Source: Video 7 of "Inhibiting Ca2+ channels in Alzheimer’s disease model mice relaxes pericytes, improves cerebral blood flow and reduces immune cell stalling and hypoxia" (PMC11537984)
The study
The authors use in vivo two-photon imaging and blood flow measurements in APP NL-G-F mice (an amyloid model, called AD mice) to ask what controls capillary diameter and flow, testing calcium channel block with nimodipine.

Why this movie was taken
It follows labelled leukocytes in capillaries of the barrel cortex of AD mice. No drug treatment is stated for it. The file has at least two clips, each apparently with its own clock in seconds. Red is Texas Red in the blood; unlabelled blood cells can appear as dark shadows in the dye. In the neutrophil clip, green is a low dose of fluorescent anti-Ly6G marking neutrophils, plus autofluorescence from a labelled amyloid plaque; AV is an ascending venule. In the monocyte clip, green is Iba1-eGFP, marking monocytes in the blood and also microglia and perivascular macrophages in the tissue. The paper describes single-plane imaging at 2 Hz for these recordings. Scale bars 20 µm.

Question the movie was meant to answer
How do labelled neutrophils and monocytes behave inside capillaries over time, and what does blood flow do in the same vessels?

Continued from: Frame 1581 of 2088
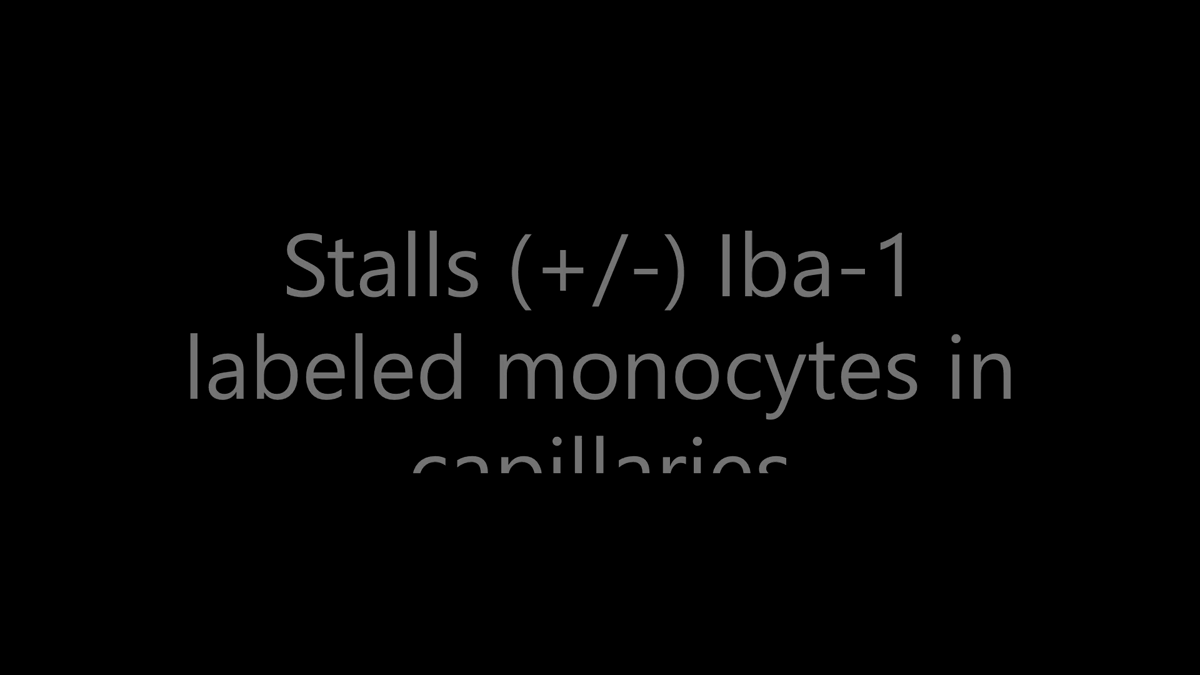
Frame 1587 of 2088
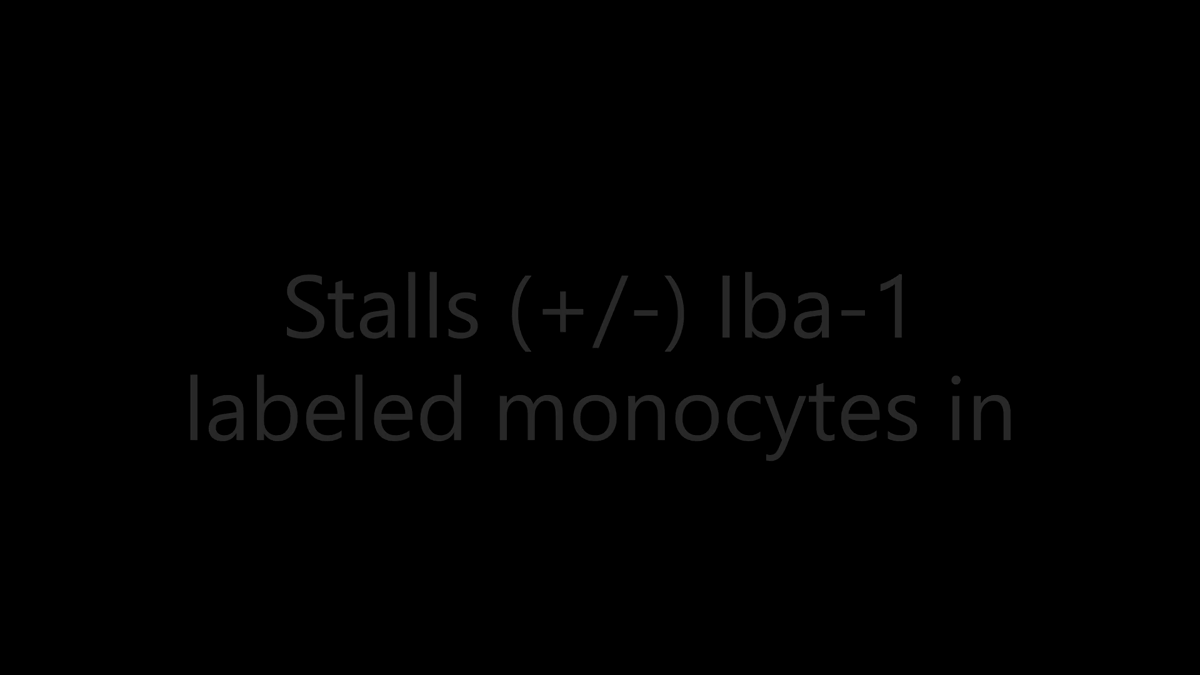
No capillary, monocyte or red cell is visible in this interval, because the title card has almost finished fading out. Nothing can be added about flow, and the arch's block still has no observed end.

The main risk of misreading the coming clip is the tissue's own Iba1-eGFP cells. In other work, many microglia sit with their cell bodies against capillaries, and in a single optical plane one lying just above or below the vessel could look as if it were inside it. A microglial body normally stays put for minutes and sends branched processes into the tissue. A monocyte should instead be compact, displace Texas Red plasma from the lumen and, if it moves, follow the vessel's path. An eGFP cell that arrives or leaves along the dye column would therefore be the most convincing monocyte.

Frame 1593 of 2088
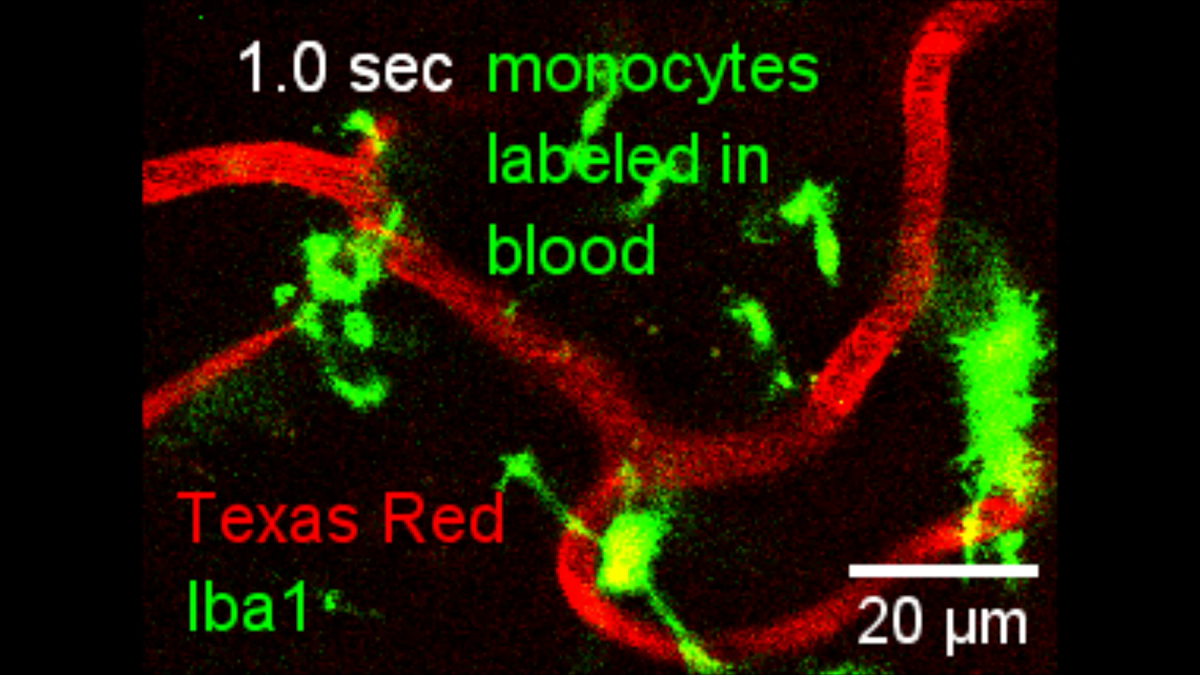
The tissue returns as a capillary network whose main channel branches into a side loop. At 1.0 s no Iba1-eGFP cell can be placed confidently inside a lumen, so no monocyte plug is established yet. Fine striations in parts of the main channel, which is about 5 µm wide, are consistent with red cells moving during the scan. The side loop and the thin capillary that runs up to the ring-like cluster look smoother, but one time point cannot show whether either has stalled. That thin capillary is probably a branch of the main channel whose mouth the cluster surrounds.

Most of the eGFP probably belongs to tissue cells. The compact body in the loop's bend sends out long processes and the dye column curves around it, which fits a capillary-associated microglia or perivascular macrophage better than a monocyte. The ring-like cluster near the other fork and the large ragged mass touching the loop's far end could be grouped microglia or macrophages, perhaps gathered at amyloid, though no plaque is identified here. A monocyte could still lie hidden where eGFP overlaps the dye.

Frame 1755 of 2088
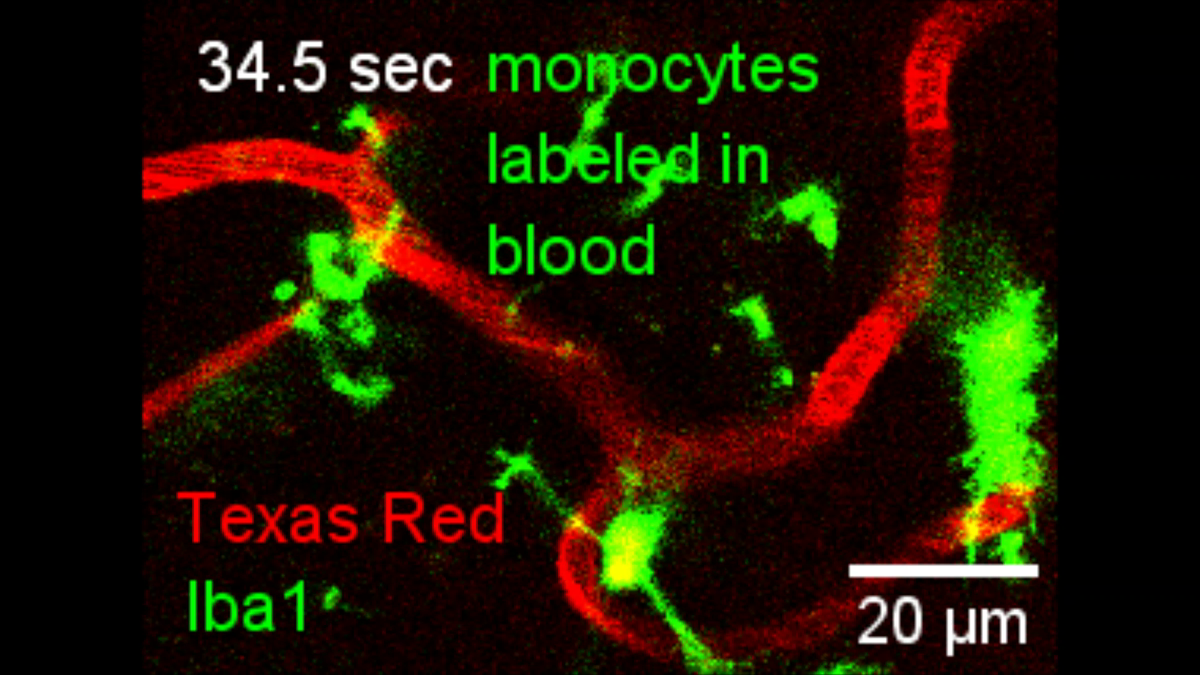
Monocytes pass through this network without leaving a lasting block. An Iba1-eGFP cell fills the main channel beside the large tissue cluster at 6.0 s, interrupting the Texas Red column, though the site held plasma at 5.0 s and holds it again by 7.5 s. Another eGFP body, about 10 µm long, fills the far end of the loop at 7.5 s, and dye is back there by 8.0 s. A clearer lumen-filling cell sits slightly farther along the main channel at 17.0 s, after a clear view at 16.0 s, and is gone by 18.5 s, while the microglia-like cells stay put. Each stay is therefore shorter than about 2.5 s.

These cells must deform to fit a roughly 5 µm lumen, but this is far too brief for firm adhesion or slow crawling. If the first two sightings were one cell travelling through the fork, it covered about 100 µm in 1.5 s, roughly 70 µm/s, slow for a red cell but plausible for a squeezed leukocyte; two cells are equally possible and flow direction is unresolved. Passages falling between the times shown would be missed.

Plasma and red-cell shadows keep rearranging in the main channel and loop. The thin branch alternately fills with dye and nearly empties, so it too is probably perfused, intermittently.

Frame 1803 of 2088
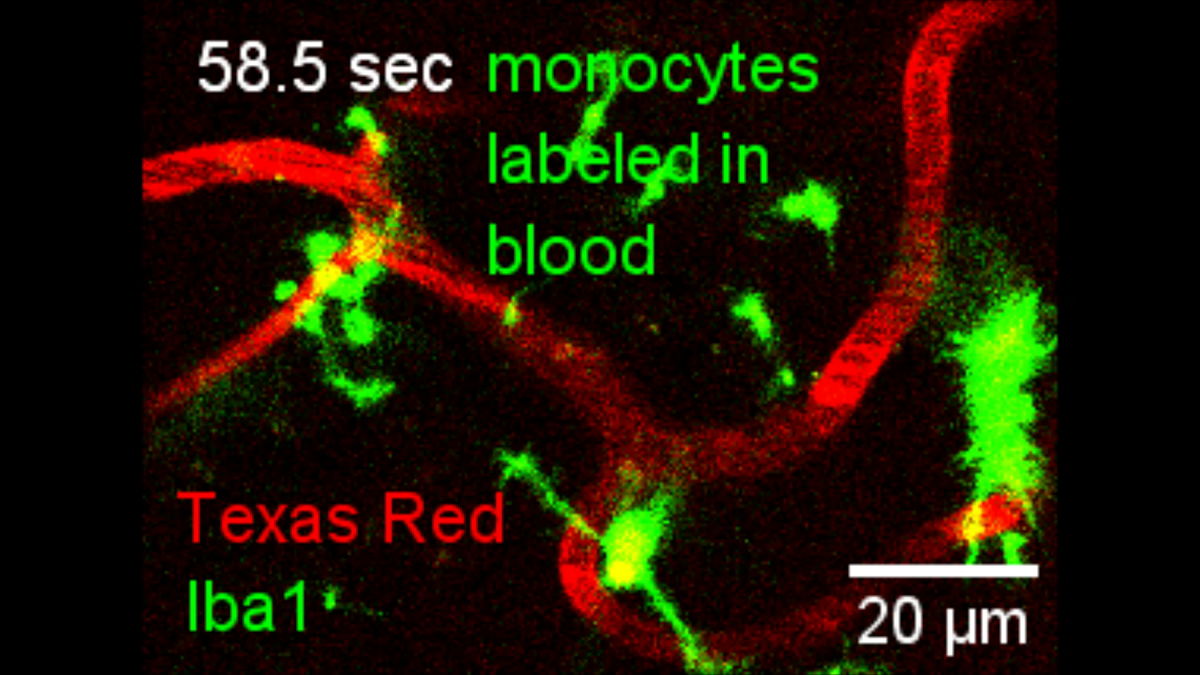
Blood keeps moving through the main channel to 58.5 s with no new Iba1-eGFP cell seen in its lumen, so the earlier monocyte passages left no lasting stall here. Red-cell shadows and plasma rearrange at each sample. At 54.5 s an almost cell-free plasma slug ends abruptly at a darker stretch beside the large tissue cluster, and by 56.5 s the dye column is continuous again. The dark stretch is probably packed red cells or an unlabelled leukocyte; the eGFP haze there does not rise, so no monocyte is present. Unlabelled cells therefore interrupt the plasma column as readily as monocytes did, and clear just as fast.

The thin branch keeps filling and emptying. Its dye is strong at 46.5 s, nearly gone at 54.5 and 56.5 s, and at 58.5 s runs through the ring-like eGFP cluster to the fork, as expected if those cells surround the branch's mouth. Blood cells entering and leaving would explain this, making a continuous stall less likely, although a small focal shift could contribute.

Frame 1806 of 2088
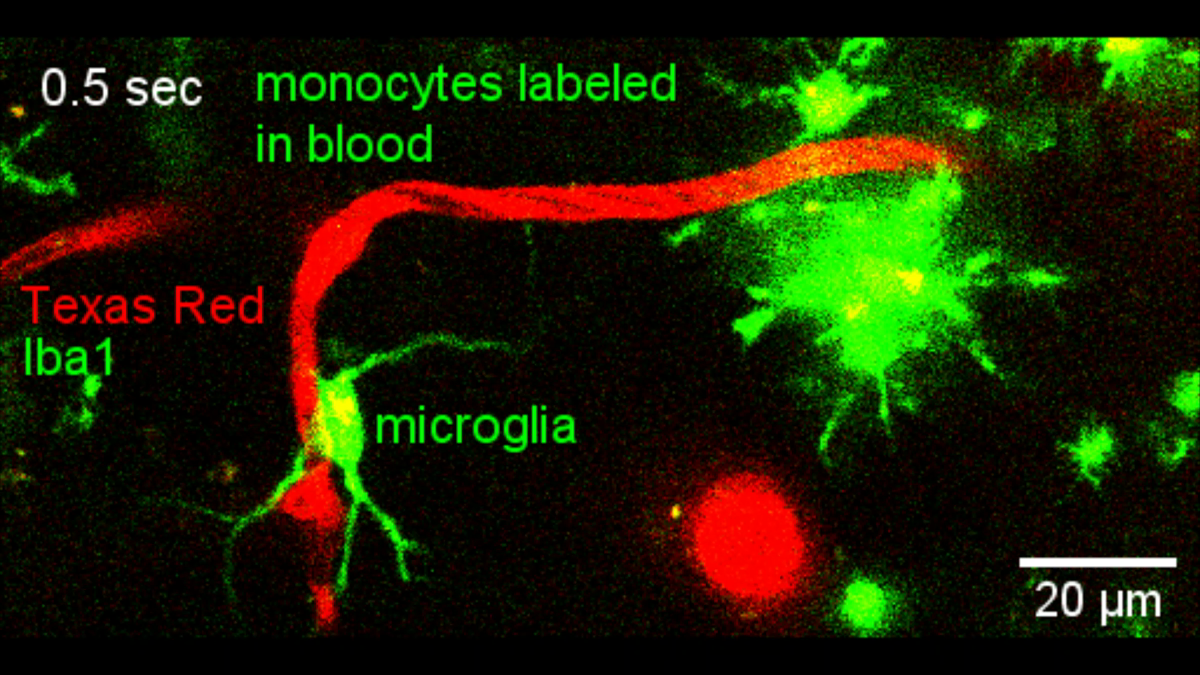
The recording moves to a different capillary, so the earlier network ends at 58.5 s with no lasting monocyte block seen. In this vessel at 0.5 s, long oblique dark streaks run through the Texas Red column between the bend and the large Iba1-eGFP mass, as expected if red cells are moving during the scan. Flow is therefore probably present at the start.

No monocyte can be placed in the lumen yet. The labelled microglia has its body against the capillary and sends branched processes into the tissue. Dye is interrupted beside it and narrows below, perhaps through overlap, blood cells, a tight lumen or the vessel leaving focus. The large mass with radiating processes is probably microglia gathered around an unlabelled plaque. Where the capillary touches it, mixed signal could hide a monocyte. The round dye-filled profile, about 16 µm across, is probably a penetrating arteriole or ascending venule cut crosswise.

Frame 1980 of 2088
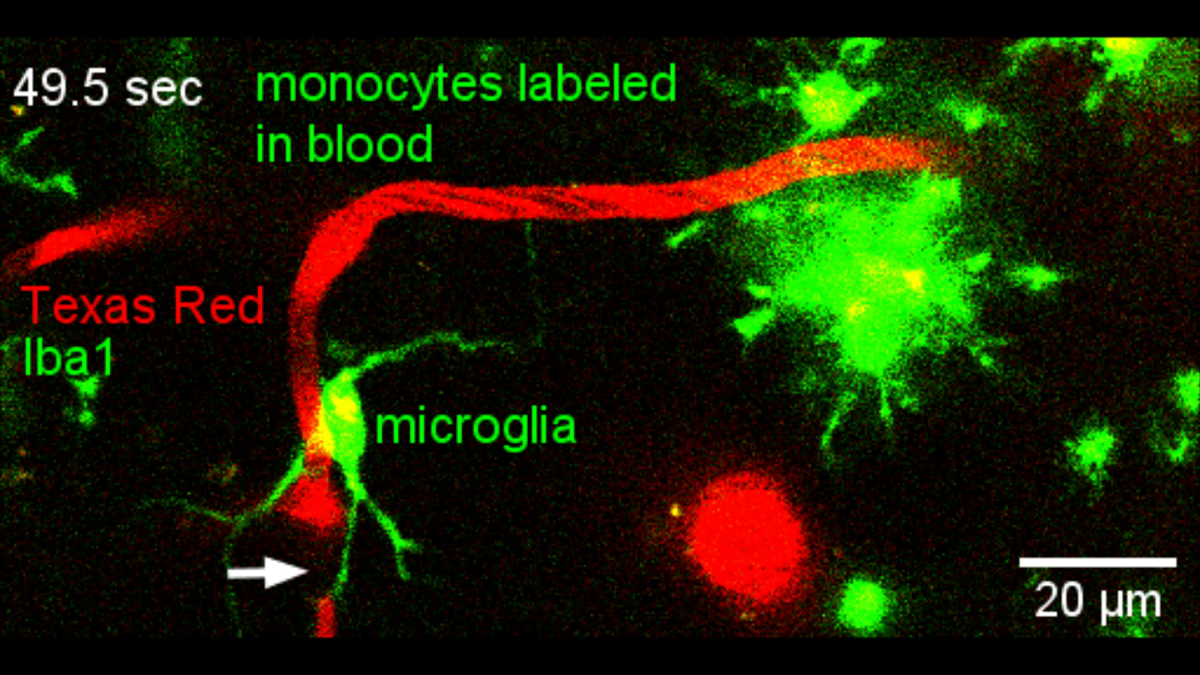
A cell without eGFP has probably just lodged in the lower limb of this capillary, below the microglia, giving a candidate stall with no labelled monocyte. Until then the limb filled with plasma at one sample and was darkened by blood cells at another, so cells were passing; it was still full of plasma at 46.5 s. From 47.0 to 49.5 s a gap about 7 to 8 µm long separates dye on both sides. The trapped plasma beyond it slips away from the fork at only about 0.5 µm/s, so flow in the limb has all but stopped, and this slow, steady creep over six samples makes one lodged body likelier than a succession of cells.

The limb is narrow, about 2.3 µm wide when dye fills it. If it is round, the gap holds only about 35 fl, closer to a squeezed red cell than to a whole leukocyte, so tightly wedged red cells or the end of an unlabelled leukocyte could each be the plug.

Flow has not stopped throughout the vessel. Oblique red-cell streaks persist in the stretch toward the plaque-like mass, and cell shadows darken the limb above the microglia at 48.5 s. The wedge-shaped dye pool just before the gap may be a fork whose out-of-plane branch still carries blood. The microglia's body stays put, giving no sign that it caused the block.

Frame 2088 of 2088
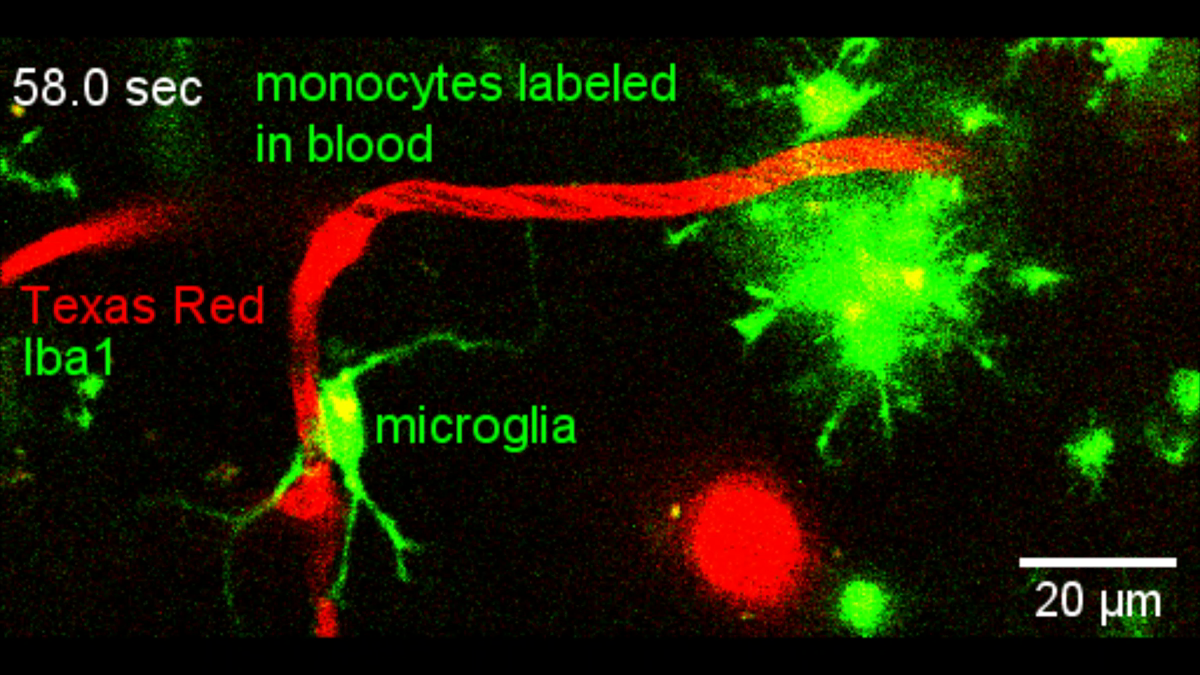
The unlabelled plug gives way, so this was a brief stall and not a lasting block. The plasma beyond the gap is still creeping away from the fork when it speeds up after 50.0 s, slipping about 2.4 µm by 51.5 s. By 52.0 s it has left the field and plasma from the fork has pushed about 3 µm into the gap; the limb is then dim with blood cells at 54.0 and 56.0 s, and a shadowed column with bright plasma beyond it runs through at 58.0 s. The blocking body therefore moved down, away from the microglia, which gives the direction of flow in this limb. A cell that yields slowly under pressure and then slides free would fit this acceleration, whether a stiff leukocyte or wedged red cells.

No Iba1-eGFP fills the gap, so a labelled monocyte was not needed for this stall of about 5 s. Red-cell streaks toward the plaque-like mass, and changing shadows above the microglia, show that blood kept moving upstream, probably through the fork's out-of-plane branch. The microglia's body and processes barely change, so nothing shows that it released the plug.

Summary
Cortical capillaries are about as narrow as blood cells, so one stiff or adherent cell can close a branch while pressure sends blood through its neighbours. In the first clip (0.0–59.0 s), two Ly6G-labelled neutrophils race along a flowing capillary near an ascending venule, about 57 and 28 µm in half a second at 36.5 and 53.0 s. Another branch stays blocked without Ly6G signal, its blood creeping only about 3 µm in a minute. In the second clip (0.0–59.5 s), introduced as lacking a neutrophil, the arched branch beside the plaque stays blocked just before a venular tributary. Its plasma shows no red-cell shadows, while nearby vessels keep flowing; its gap lacks Ly6G signal, and its release is never seen.

In the first monocyte network (1.0–58.5 s), Iba1-eGFP cells fill the lumen at 6.0, 7.5 and 17.0 s. Dye has returned by 7.5, 8.0 and 18.5 s, so each stays less than about 2.5 s.

In the last capillary (0.5–58.0 s), a gap without eGFP closes a limb about 2.3 µm wide from 47.0 s, just below a labelled microglia. Its contents creep at about 0.5 µm/s, then speed up, and plasma pushes in by 52.0 s. Red cells keep moving upstream, probably through an out-of-plane branch.

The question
The movie answers this largely. Labelled neutrophils (frames 389–405 and 469–485) and monocytes (frames 1605–1721) fill capillaries but pass quickly, and red cells flow in the same vessels soon after. The longer stalls seen here, two of about a minute (frames 301–509 and 813–1287) and one of about 5 s (frames 1901–2061), hold no clear labelled leukocyte, and only the last is seen to start and clear.

This does not clear leukocytes of blame. Labelled neutrophils do stop for seconds in another recording of the same study, and plugs here could be poorly labelled or of another type. What each plug is remains unknown. Whether red cells halt around each monocyte cannot be told, because most samples between sightings are not shown. Without controls the movie cannot test cause or Alzheimer's specificity.

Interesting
1. The two stalled branches measured are the narrow ones: about 2.2–2.8 µm for the arch and 2.3 µm for the last limb, against roughly 4–5 µm in flowing vessels beside the arch and in the channel monocytes crossed. Both also sit beside junctions. Narrow lumens, perhaps set by local pericyte tone, may trap cells that wider capillaries pass. Confidence is low with two cases and single-plane widths. Map many stalls against labelled pericytes and lumen diameter, with and without nimodipine.

2. The stalled arch holds plasma but no visible red cells. A plug may let some plasma leak past, as the faint dye thread in its gap hints, or red cells may follow the faster branch at the inlet fork. The red-cell absence is fairly certain; its cause is a guess. Photobleach or photoactivate dye in the arch and time its recovery, with volume imaging of the inlet.

3. Iba1-eGFP overlaps the capillary along the radiating, plaque-like mass, yet red-cell streaks persist just upstream. Microglia may wrap this vessel without stopping flow, although out-of-focus signal could mimic contact. Confidence is low for wrapping, moderate for continued flow. Label amyloid and basement membrane, image in three dimensions, and measure diameter and flow before and after microglial depletion.

